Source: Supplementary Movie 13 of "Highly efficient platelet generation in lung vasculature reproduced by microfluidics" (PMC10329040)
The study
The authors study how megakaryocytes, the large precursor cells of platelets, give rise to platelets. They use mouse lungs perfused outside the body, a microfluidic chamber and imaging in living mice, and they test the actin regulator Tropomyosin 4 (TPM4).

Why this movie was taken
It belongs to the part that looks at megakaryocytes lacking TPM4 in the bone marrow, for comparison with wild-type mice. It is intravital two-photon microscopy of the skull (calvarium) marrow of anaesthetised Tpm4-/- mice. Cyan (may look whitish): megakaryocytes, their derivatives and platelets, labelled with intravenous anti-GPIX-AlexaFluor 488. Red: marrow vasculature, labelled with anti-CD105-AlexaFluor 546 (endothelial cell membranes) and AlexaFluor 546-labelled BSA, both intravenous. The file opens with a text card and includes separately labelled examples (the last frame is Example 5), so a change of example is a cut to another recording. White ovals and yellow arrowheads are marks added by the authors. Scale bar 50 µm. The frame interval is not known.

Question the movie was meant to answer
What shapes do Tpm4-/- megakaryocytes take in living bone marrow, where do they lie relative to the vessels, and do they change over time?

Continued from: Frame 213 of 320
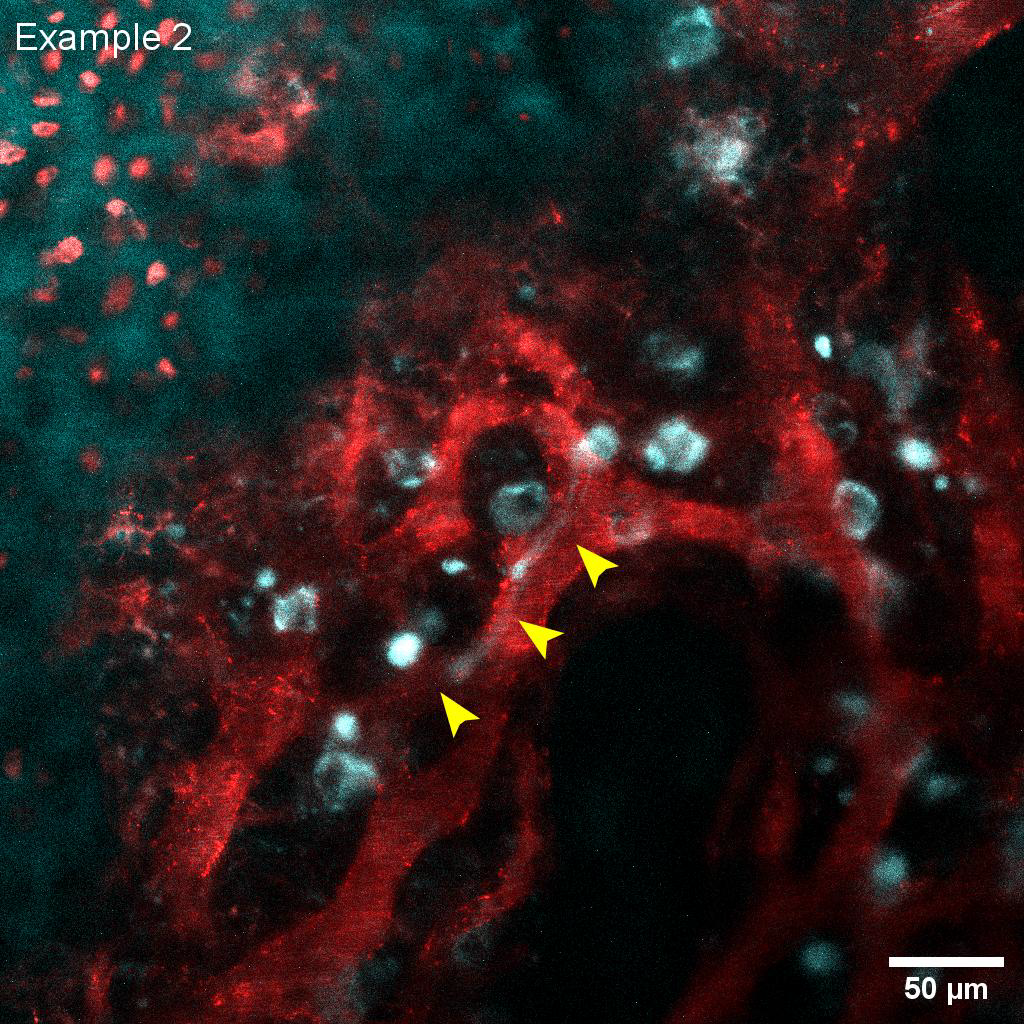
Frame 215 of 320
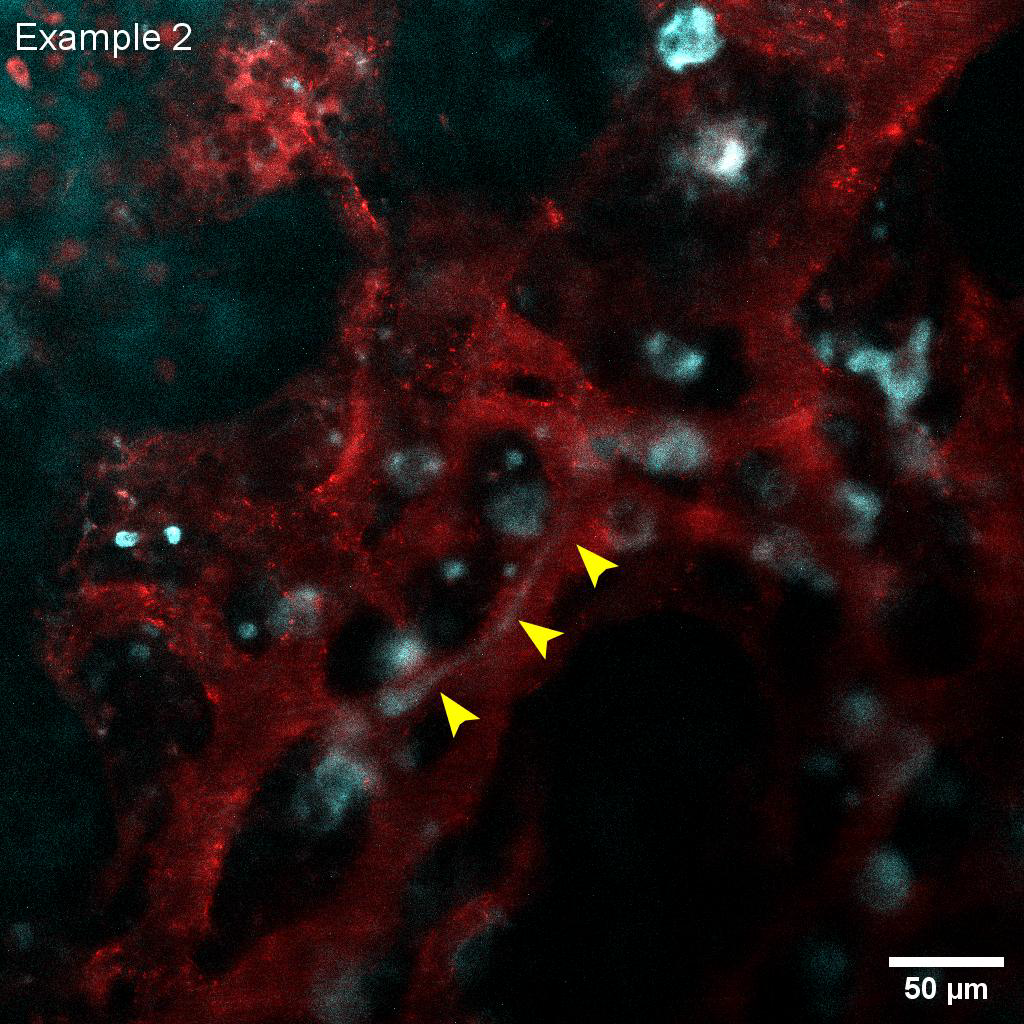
The Tpm4-/- proplatelet-like process is advancing along the vessel: its thick, blunt tip moves about 30 µm further from the junction over these three frames, past the last arrowhead, while neighbouring megakaryocytes keep their lateral positions. Growth by microtubule sliding, pull from the flowing blood, or both could move the tip this way.

The view also shifts in depth here, because bone, vessels and cells all change together: the bone signal recedes while sinusoids open out and some megakaryocytes fade as others appear. Part of the apparent advance could therefore be more of a sloping process coming into the plane, but the tip moves steadily along the lumen in both steps.

Combined, the process spans roughly 130-140 µm. It is continuous through the earlier gap, which favours one long proplatelet over pieces in line. The midway swelling I described may be a separate small body, since one now lies just outside the vessel there.

The rounded cell at the junction remains the likely parent: the shaft runs up to its edge before that cell fades with the change of depth, and the thick far end looks like a free tip rather than a cell body. Elsewhere, an irregular, branched megakaryocyte between vessels is more fully exposed, so shapes here are not uniformly round.

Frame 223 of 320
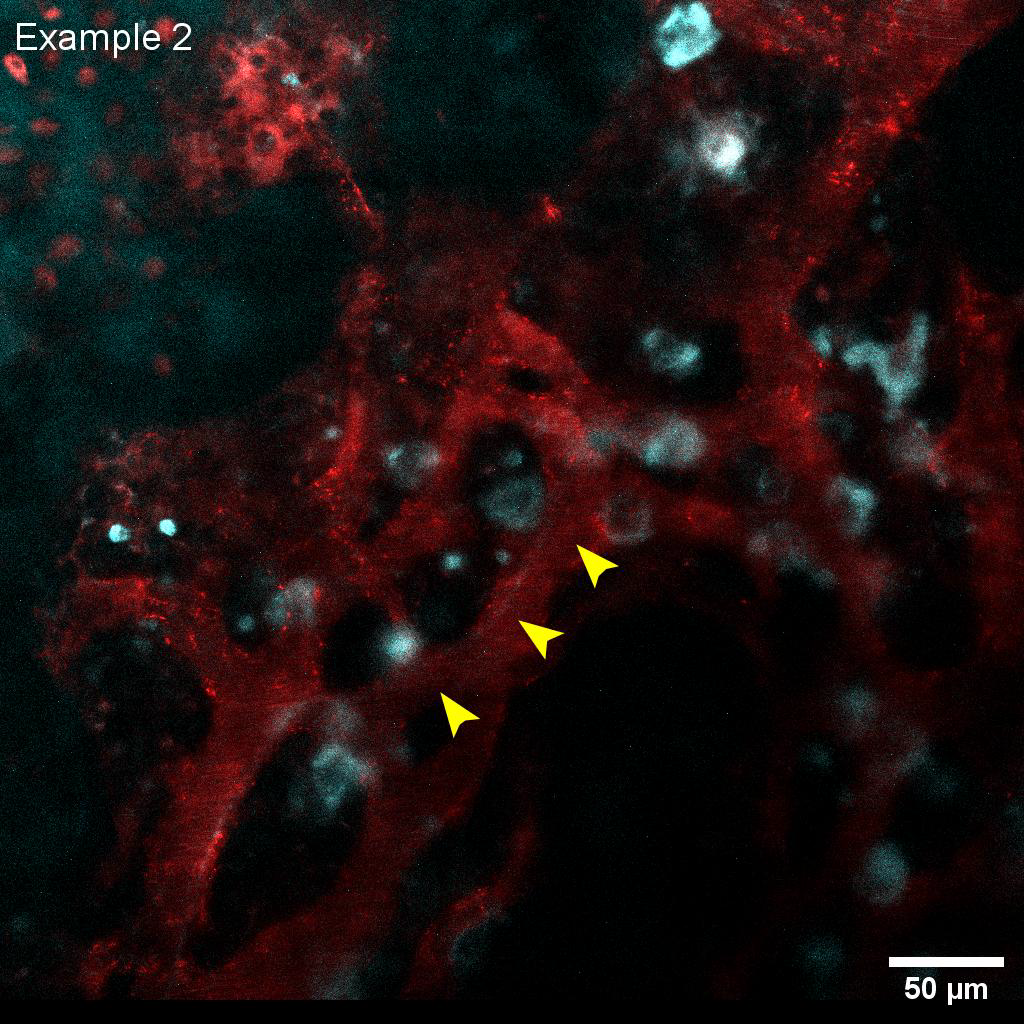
The Tpm4-/- proplatelet is drawn far downstream as one very long, thinning process. Its thick, blunt tip moves past the perivascular megakaryocytes, follows the bend into the next sinusoid stretch and travels roughly 185 µm before it leaves the field, at first about 20 µm per frame and then in larger, uneven steps. The neighbouring cells stay put, so this is movement along the vessel. The thick end is a free leading tip, which places the parent upstream, at or beyond the junction.

The shaft behind it thins to a faint line. It is hard to see in the marked stretch midway and is lost for one frame when the whole plane blurs, but a dim strand is still present there in the last frames, and a brighter length lies along the downstream wall. The process, close to 300 µm in all, was therefore probably still tethered when its tip left view, and detachment is not shown. A free fragment would probably have been swept away within a frame, so the stepwise advance also fits a tethered process paying out under flow. Shear probably dominates over microtubule sliding, so Tpm4-/- megakaryocytes can apparently still extend very long processes into the blood.

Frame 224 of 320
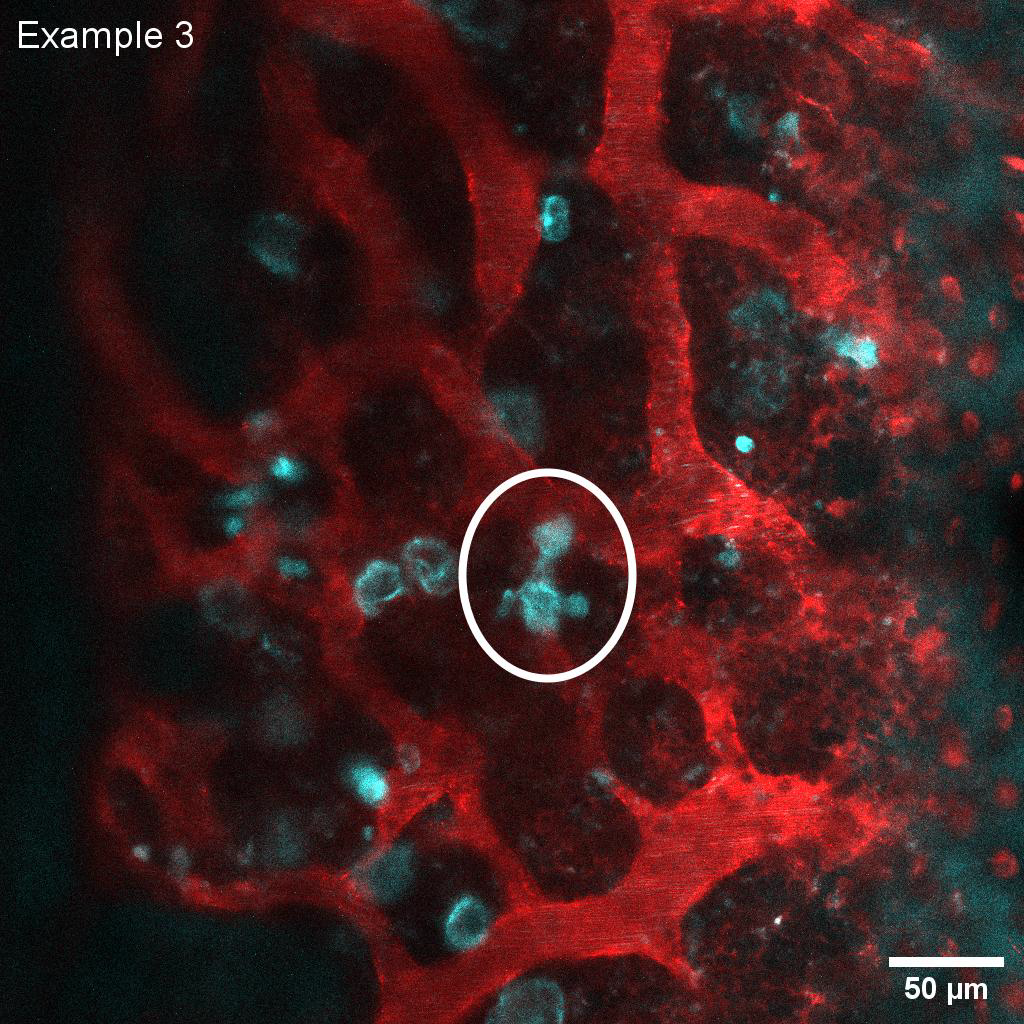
This is a cut to another Tpm4-/- recording, where the marked megakaryocyte is not rounded but bears several short, thick lobes. Its GPIX-positive body, about 20 µm across, carries smaller lobes on opposite sides and joins a further mass through a neck roughly 5 µm wide, spanning about 50 µm in all. The lobes lie mostly in the dark marrow space rather than clearly in a lumen, although the far mass overlaps faint vessel signal and may touch a sinusoid above or below this plane.

The cell could be extending blunt protrusions, pinching into large pieces within the marrow, or overlapping a neighbour; one view cannot decide. When another actin regulator, WASP, is defective, platelets can be released prematurely into the marrow instead of the blood (PMC8431150), so ectopic release is worth watching for, but none is seen yet. Most neighbours remain rounded, some as GPIX-rimmed shells against sinusoids, and streaks in the lumens fit ongoing blood flow.

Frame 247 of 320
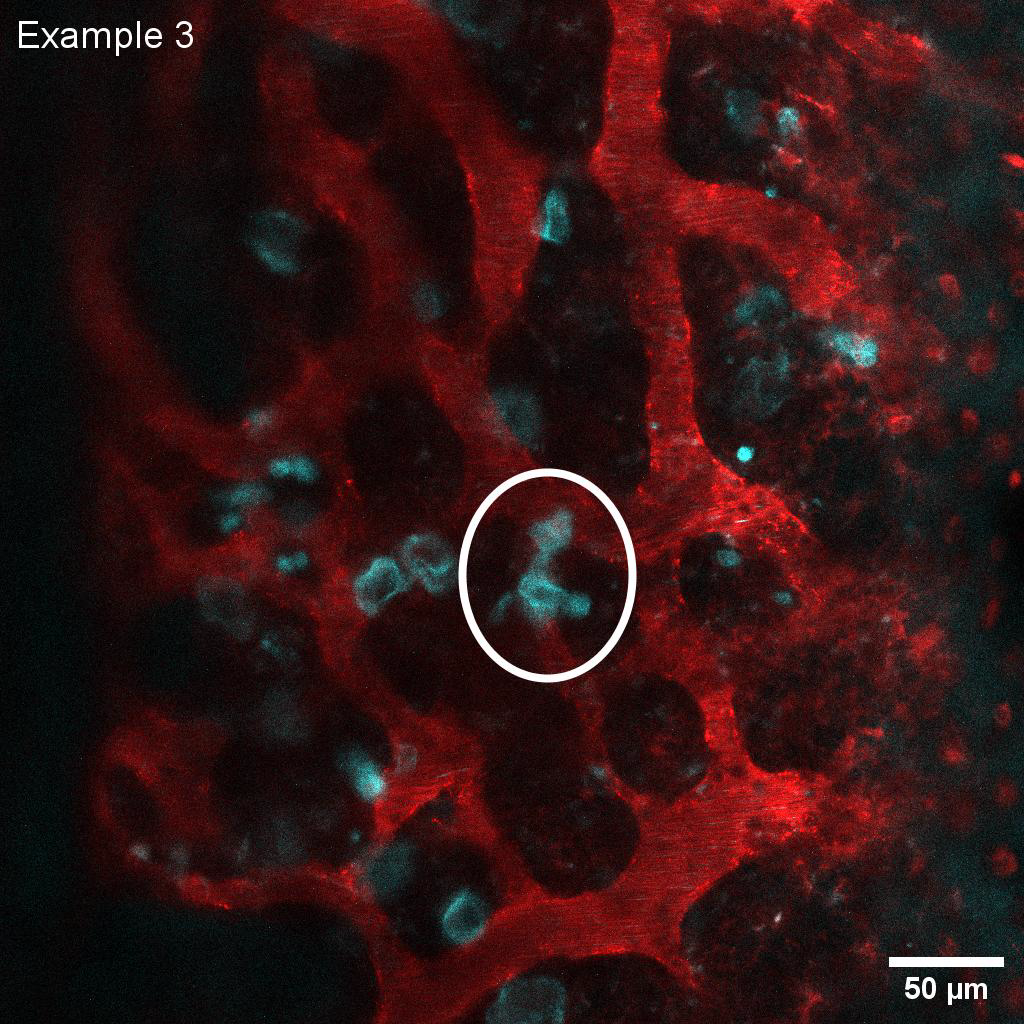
The marked Tpm4-/- megakaryocyte keeps its branched form and sheds nothing visible. Its neck stays joined to both masses and merges more smoothly with the main body, which favours one lobed cell over pieces pinching off or an overlapping neighbour. The body becomes less bulky on its lower side, one side lobe lengthens slightly, and the opposite lobe becomes a slimmer, slanting process. Actin and myosin could be slowly reshaping the cortex, but neither lobe becomes a thin, beaded proplatelet or clearly enters a lumen.

Some of this is probably a slow depth drift, because unrelated cells change too: a rimmed cell on a sinusoid wall loses its dark centre, and a GPIX-positive body about 7 µm across, only faint at the start, brightens nearly in place at the edge of a nearby marrow island while a neighbouring body persists. Because it was already there, it more likely came into the plane than arrived by migration or shedding. Most megakaryocytes stay rounded and in place, so marked and unmarked cells alike look largely static beside flowing blood.

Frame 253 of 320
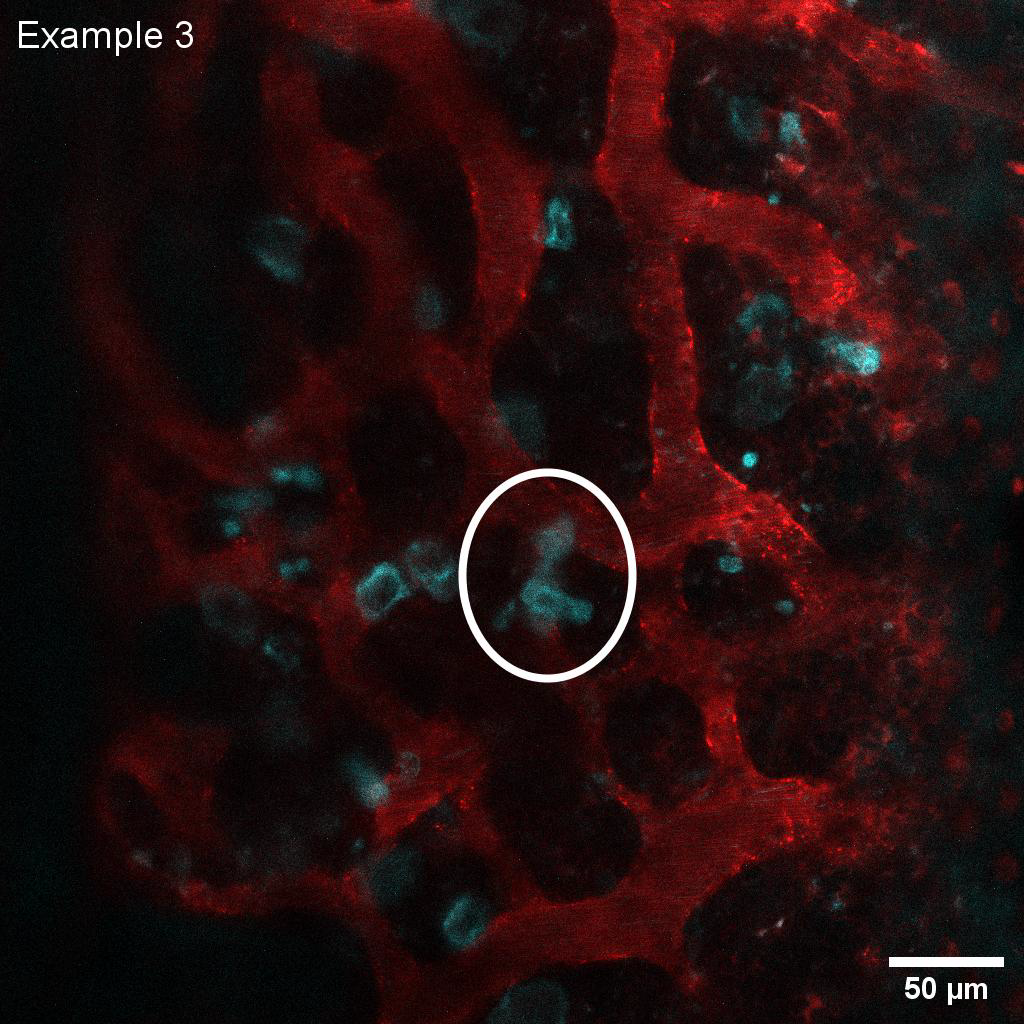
The marked Tpm4-/- megakaryocyte holds its lobed shape and releases nothing visible. Its main body, the two side lobes and the neck to the far mass all persist, with only slight softening of the body's bright contour. This supports one stable, irregular cell in the marrow rather than a proplatelet-forming cell caught in rapid extension, though slower remodelling remains possible.

The two small GPIX-positive bodies in the nearby marrow island also stay put, so they are resident cells or fragments rather than pieces on their way to the blood. A small perivascular cell higher up shows a dark centre inside its GPIX rim, again better explained by a slightly different depth than by reshaping.

Labelled albumin in the sinusoids dims while puncta along their walls stand out more. Endothelial uptake of tracer could contribute, but GPIX signal weakens too, so drift or bleaching probably accounts for part of it. Streaks in the lumens indicate that blood still flows past these static cells.

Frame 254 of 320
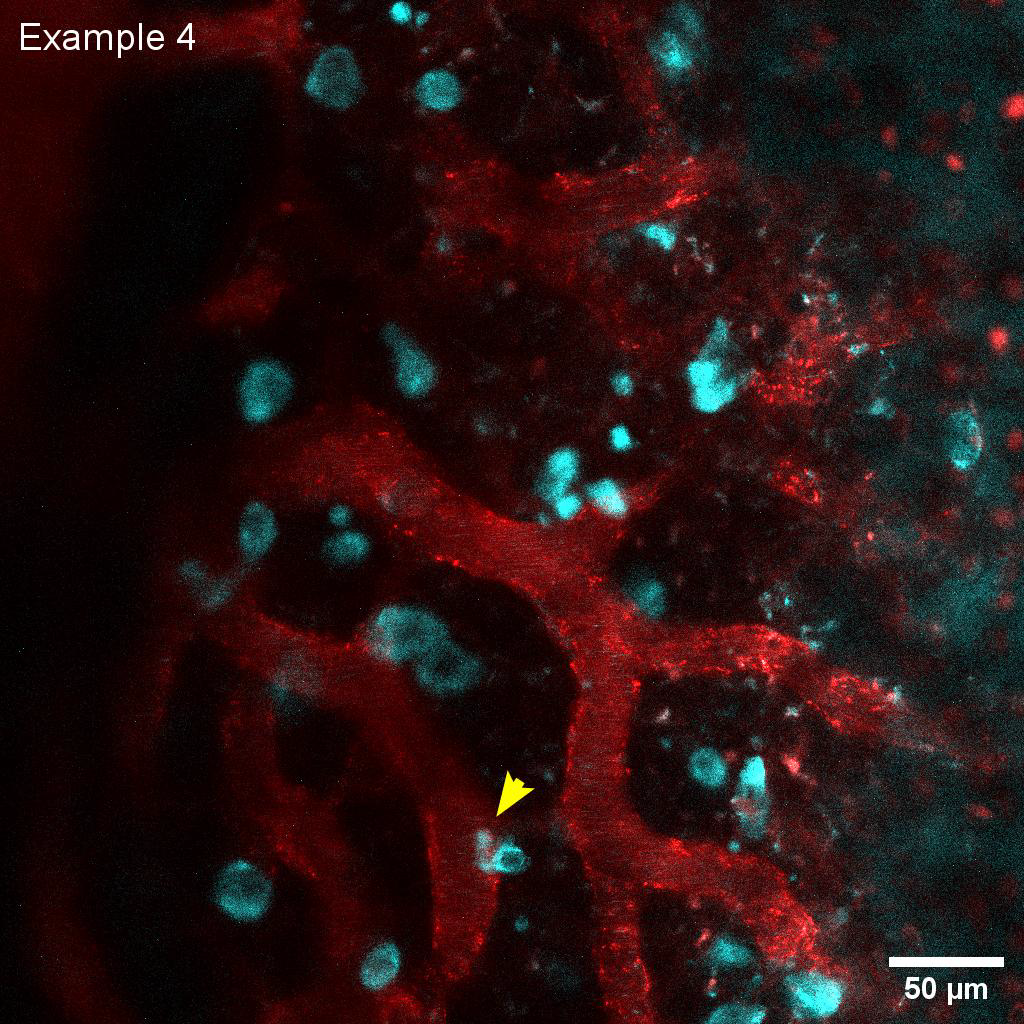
This is a cut to another Tpm4-/- recording, where the marked megakaryocyte appears to be pushing a short, blunt lobe through the sinusoid wall. Its GPIX-rimmed body, about 14 µm across with a dark centre, sits at the vessel's marrow edge, and a paler lobe roughly 8 by 18 µm joins it and overlaps the labelled lumen. The lobe lies along the inner side of the wall, as an early transendothelial protrusion would, although a cell bending over the vessel in depth could look alike. The body is smaller than the 23-28 µm rounded neighbours, so it may be cut off-centre or already partly transferred into blood; one view cannot tell.

Most other megakaryocytes are rounded, but one in the marrow is tapered. Small bright bodies, some 8-10 µm across, cluster against a sinusoid upstream or downstream and scatter between vessels; whether they are fragments or slices of larger cells remains open.

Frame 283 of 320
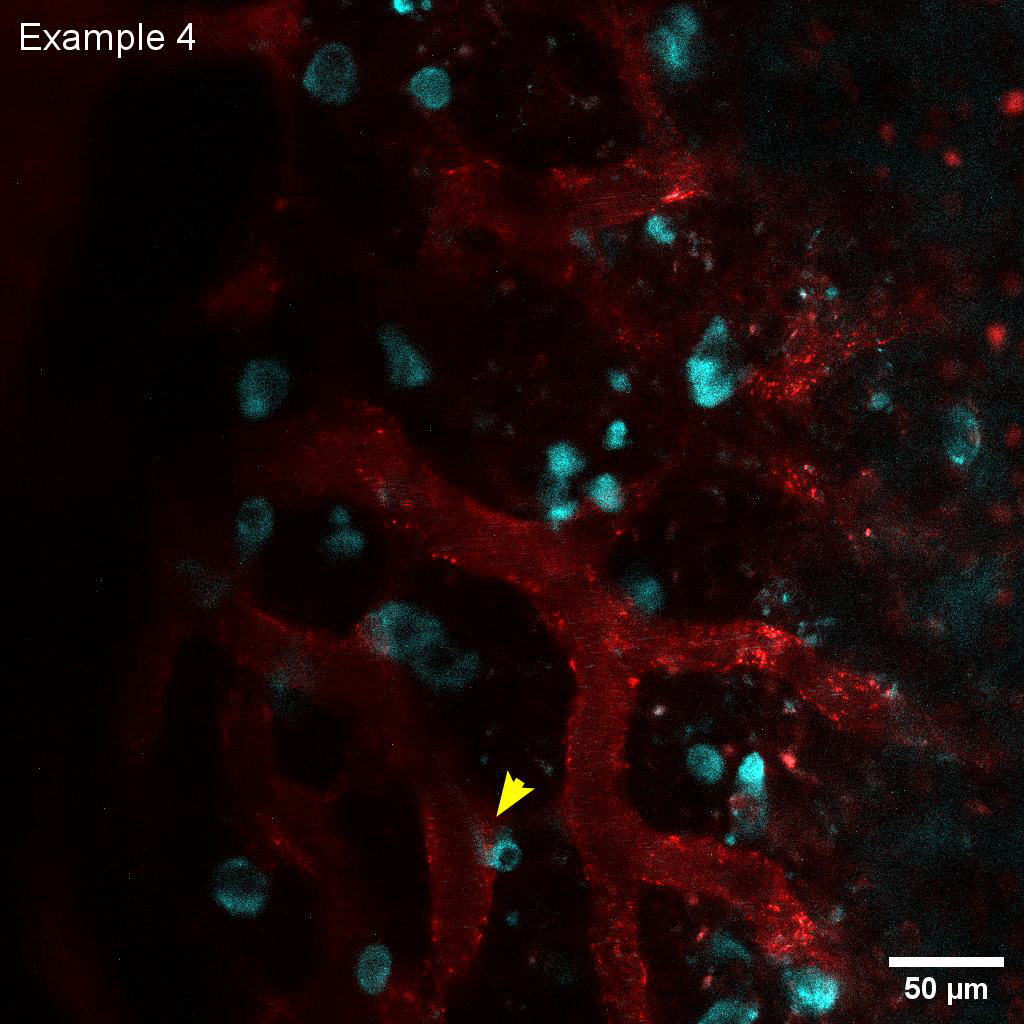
The marked Tpm4-/- megakaryocyte extends a true proplatelet-like process into the sinusoid, so its blunt lobe was an early transendothelial protrusion rather than a cell overlapping the vessel. The lobe, about 16 µm long at first, lengthens steadily along the vessel to about 45 µm by frame 271 and at least 60 µm by frame 275, perhaps 70 µm at its faint limit, while narrowing to a few micrometres; its root stays joined to the cell body at the marrow edge. Steady lengthening with thinning fits microtubule sliding, drag from blood flow, or both.

The process then fades from its far end. By the close a short, brighter root stands beside the body and a much fainter strand can still be traced about 35-40 µm along the vessel. The whole plane dims at the same time, GPIX signal in other cells falling to about half, but the strand dims more than they do. It may be thinning further, leaving the plane, or losing its end to the blood; no break or free fragment is seen. The body keeps its GPIX rim and dark centre, probably the nucleus, so the cell is not consumed.

Neighbouring megakaryocytes stay rounded and in place, so extension is a local event in one cell.

